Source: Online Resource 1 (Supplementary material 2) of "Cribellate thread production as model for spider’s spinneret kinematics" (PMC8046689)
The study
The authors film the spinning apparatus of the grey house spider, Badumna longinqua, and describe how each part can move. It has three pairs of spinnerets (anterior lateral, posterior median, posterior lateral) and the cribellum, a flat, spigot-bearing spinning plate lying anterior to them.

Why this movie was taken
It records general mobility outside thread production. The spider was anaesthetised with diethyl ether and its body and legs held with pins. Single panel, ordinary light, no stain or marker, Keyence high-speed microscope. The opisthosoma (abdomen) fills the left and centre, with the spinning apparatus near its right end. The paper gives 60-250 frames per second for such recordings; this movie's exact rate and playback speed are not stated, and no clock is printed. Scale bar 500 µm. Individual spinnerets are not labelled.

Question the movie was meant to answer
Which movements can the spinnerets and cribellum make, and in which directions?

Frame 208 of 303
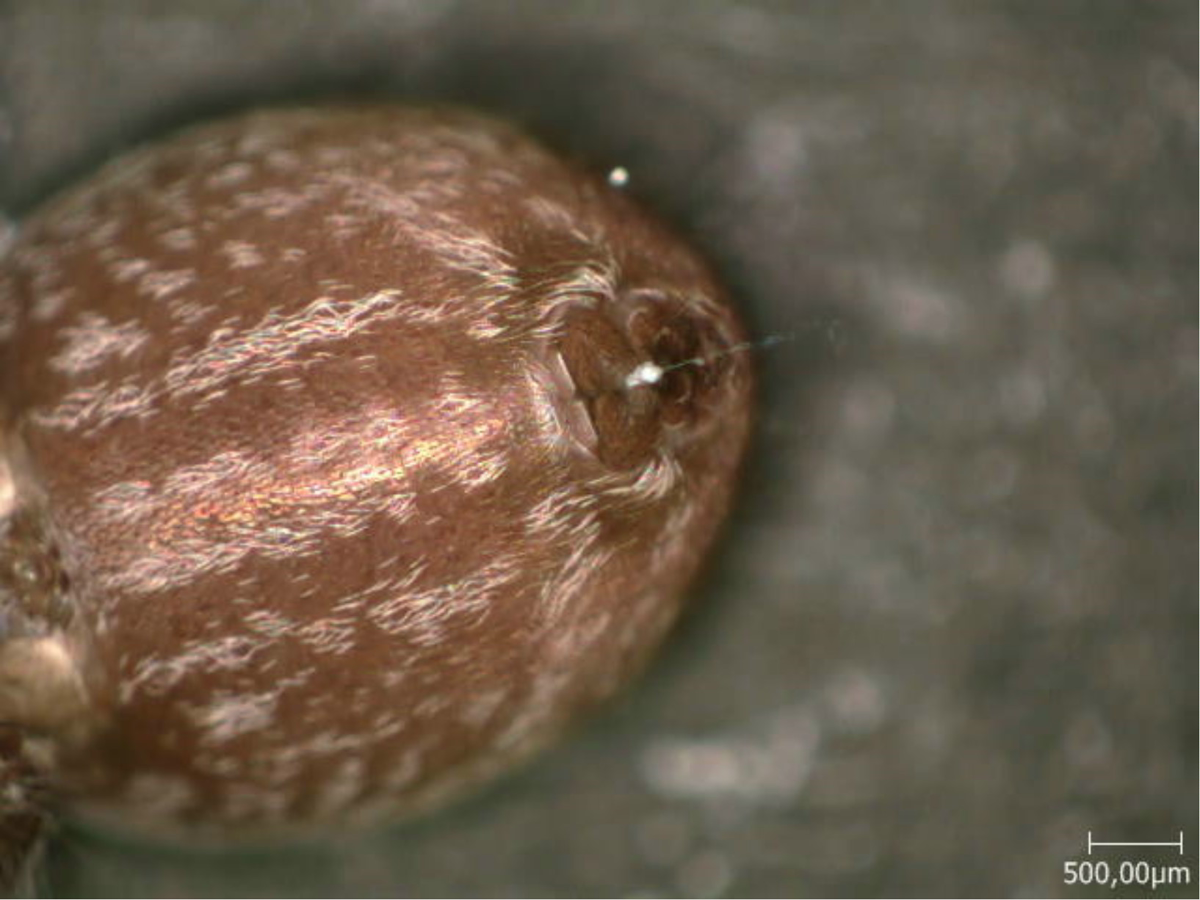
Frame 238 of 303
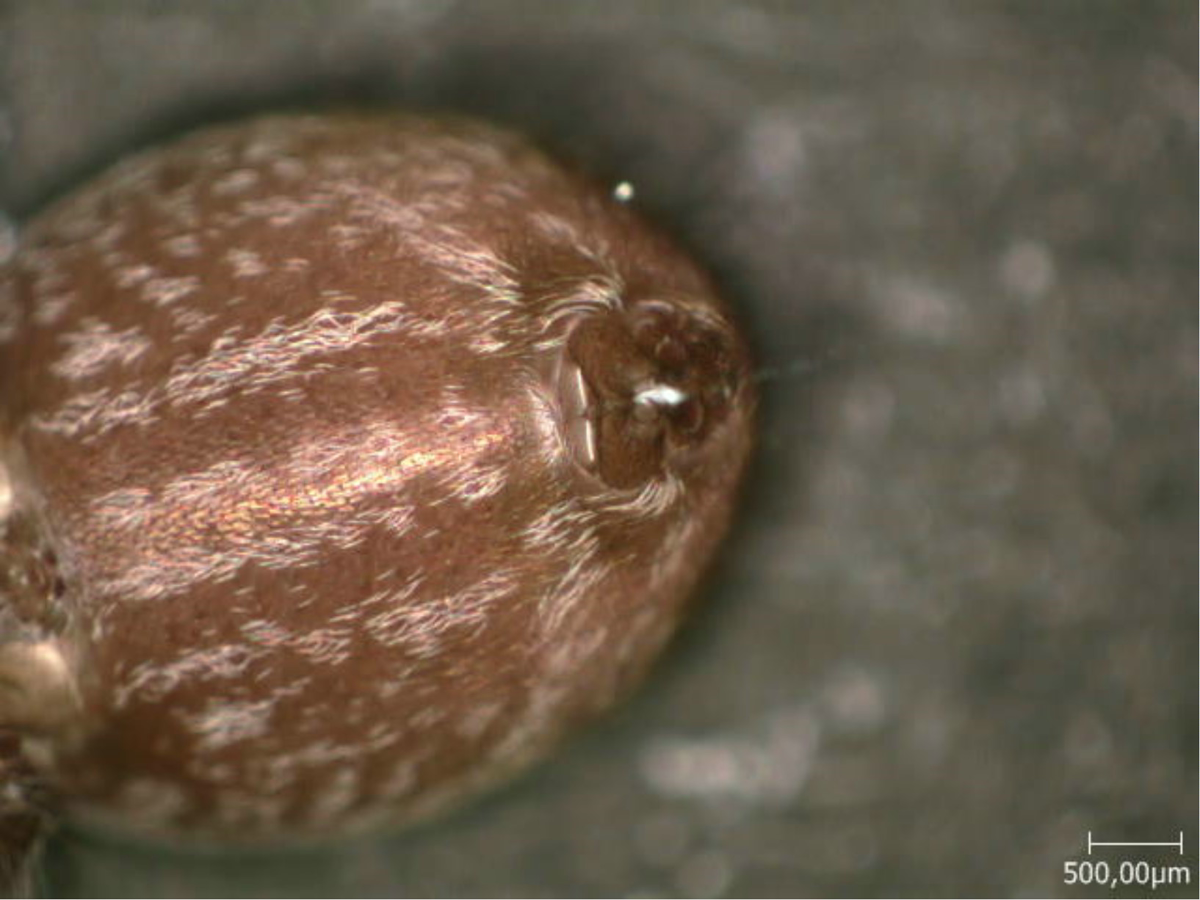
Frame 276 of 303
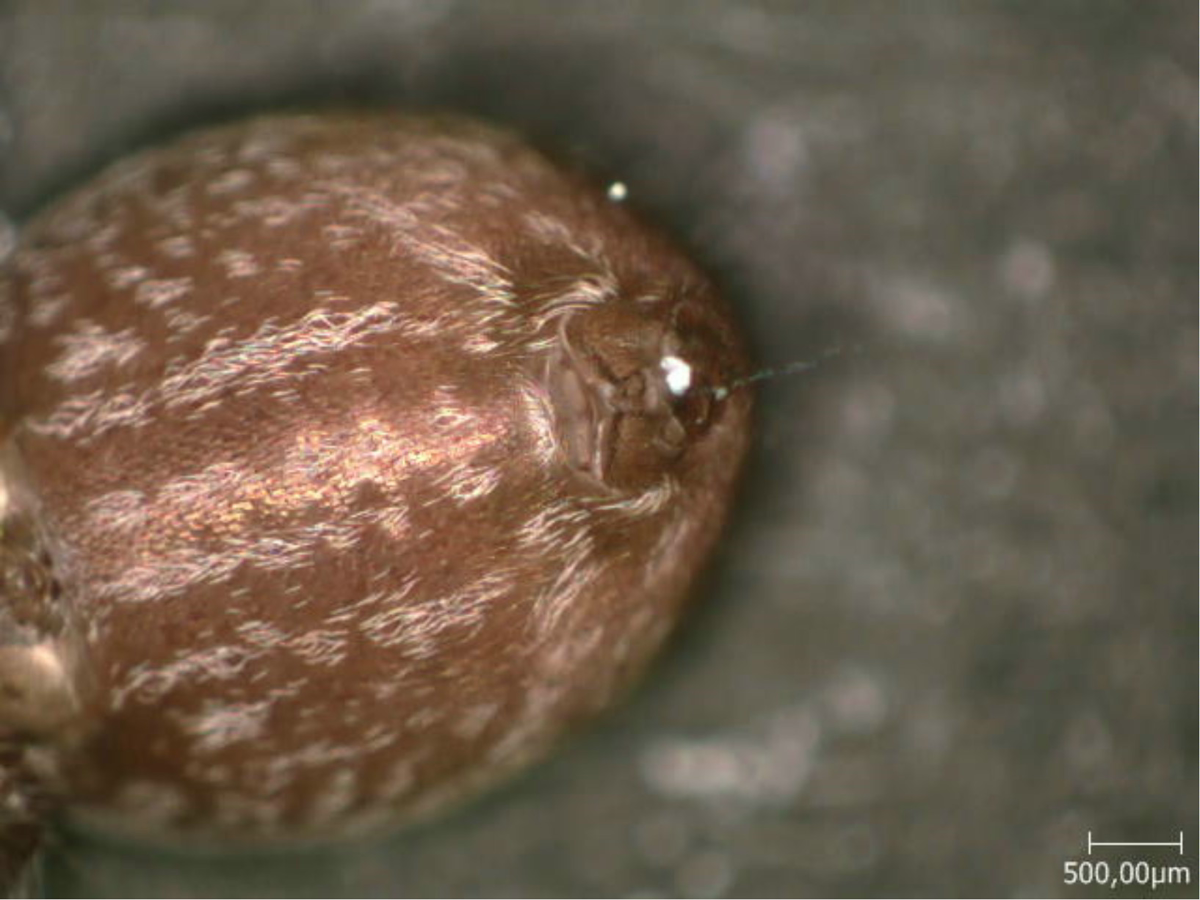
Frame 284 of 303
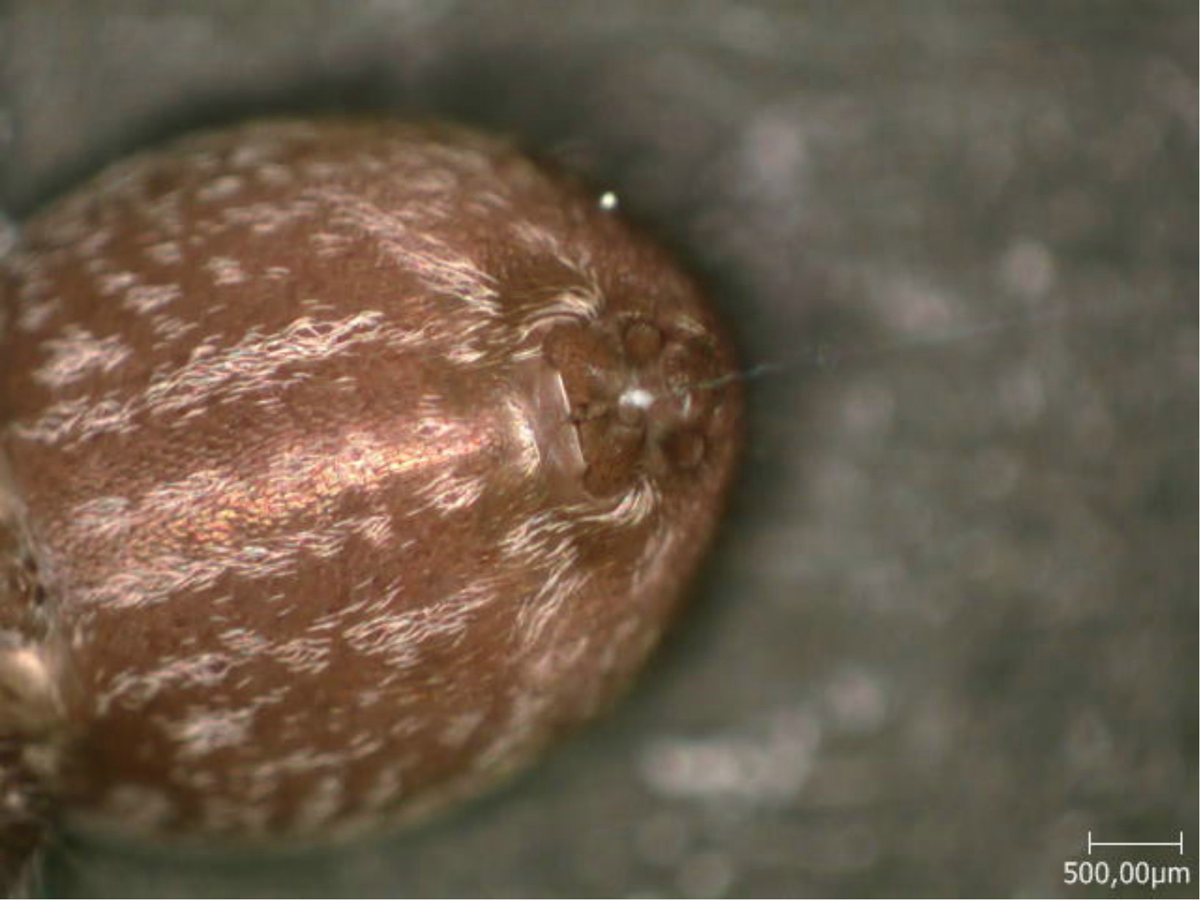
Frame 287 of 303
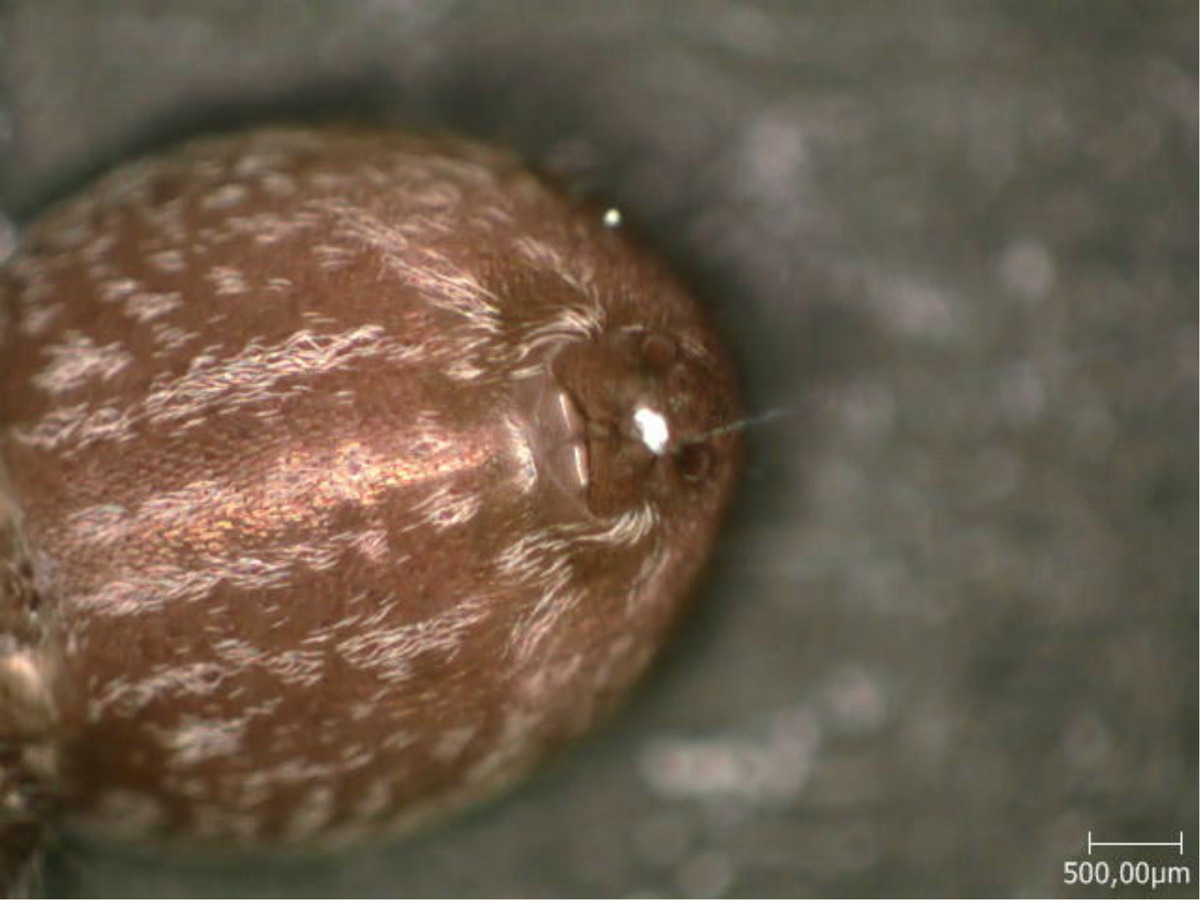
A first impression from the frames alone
Either half of the cribellum can change tilt while the other half does not, and the odd half switches sides. Seen: around frames 190-216 the half on the side of the flank's bright dot stays a narrow bright bar while the far half is a broad dull face. At frame 251 this reverses: the far half is bright and the dot-side half dull. At frame 285 the dot-side half is again the brighter one. Both are narrow and bright at 164-170, 238 and 259. During the first of these episodes the spinneret bases were judged still to about 0.01 mm. Inference: a rigid plate with one tilt should not do this. The halves are probably hinged or connected separately, each following its own spinneret base or its own muscle fibres. One-sided control of nanofibre output would matter when one leg combs at a time. A small roll of the abdomen carrying two halves with slightly different normals is the main alternative.

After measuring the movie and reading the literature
One cribellum half shines while the other dulls
In one anaesthetised spider the two halves of the spinning plate flash at different times and swap sides, but a single camera view cannot tell whether one half was tilted alone or both turned together.

The cribellum of Badumna longinqua carries two spigot fields on one base. The finding says either field can change tilt alone and that the odd one swaps sides. The decisive test, the 3D angle between the fields, needs two views and cannot be made here. This is one anaesthetised spider.

The alternation is real. The bars are those the authors outline in Fig 3. In 303 frames there are 16 one-sided episodes, 9 with the far half brighter and 7 with the dot-side half brighter; four are in the cited span. While the far half does most of its fading, at 170-185, most skin patches move about a pixel or less, so sway is not the cause there. From 190 to 216, though, the skin moves about 8 pixels, so the animal was not still throughout.

What changes is mainly a thin flash along the posterior rim; the faces of the halves look alike when aligned on that edge. A mirror-like rim can switch off with a small turn, so brightness says little about how far a half turned.

The angle between the rims in the image is a better guide, though still a projection. Against nearby evenly lit frames it shows no clear shift in 10 of 15 testable episodes, including the long ones at 182-205 and 243-258. This fits one slightly bent plate on the shared, sideways-tilting base the paper describes.

Several results go against that reading. The angle does shift in 5 of 15 episodes, each 2-3 frames long, one of them 284-285, when the body was sweeping. Rim slopes correlate at 0.94 overall but 0.14 in 150-224, where they hardly vary. In 164-184, with an almost still body, the rims close by 2.8 degrees as the far one fades. The base's in-plane angle predicts the brighter side in one stretch and reverses in two. I therefore cannot tell a common turn from a separate one.

In the spinning movie both rims were similarly bright in 18 of 18 measured frames; the lateral movie cannot show them.

The source already gives each field its own rotation, from bulging during spinning, and draws the hinge points. One-sided change is not in what I read of it. The other papers opened describe divided cribella or asynchronous spinnerets, not moving halves. What is seen is side-switching glint; separate hinges, muscles and one-sided nanofibre control are untested.

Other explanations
1. One half turns by itself, about 28%. FOR: the 5 of 15 episodes with a shifted angle; 164-184; angle correlates with brightness difference, rho 0.62 over all both-lit frames; the paper gives each field its own rotation. AGAINST: no shift in 10 of 15; rho falls to -0.07 in 150-224, the stretch with the longest episodes, and is 0.40, 0.51, 0.43 elsewhere, and 0.20 with the other tracker; at 66-67 the far half is brighter but the angle narrows, opposite to 21-23; the shifted episodes last 2-3 frames; a bent rigid plate also changes its projected angle when it pitches.
2. Abdomen sway or roll as the sole cause, about 9%. Against: 170-185 is nearly still. For: the body sweeps 16 px over 284-285, so that episode may be this.
3. Pushing by an anterior lateral spinneret, or a wet rim, about 3%. Neither was tested; in the frames viewed the dull rim is not covered.

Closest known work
Nearest: PMC8046689, the source (opened): same structure and a proposed extra rotation for each half; described as medial bulging of the fields in spinning. Left as new: only the one-sided, side-switching rim glint in the anaesthetised spider; one-sided rotation itself is not shown. PMC6872738 (opened, parts): Kukulcania with divided cribellum, asynchronous posterior spinnerets, not cribellum halves. PMC8276912 (opened, passages): Nurscia cribellum in two halves by SEM, plate 'set firmly' in cuticle. PMC4785983 (opened, passages): unpaired cribellum.

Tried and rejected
Sway as sole cause of the 170-185 fading. Base in-plane angle as predictor of the brighter side: worked in 158-260, reversed elsewhere. Different face width. 'Rims always move together': held overall (r=0.94) but not within 150-224 (r=0.14). Angle between rims as a consistent marker of the episodes: shifted in only 5 of 15. Edge tracking failed at 261-278 and was not used. A first tracking run ran out of memory.

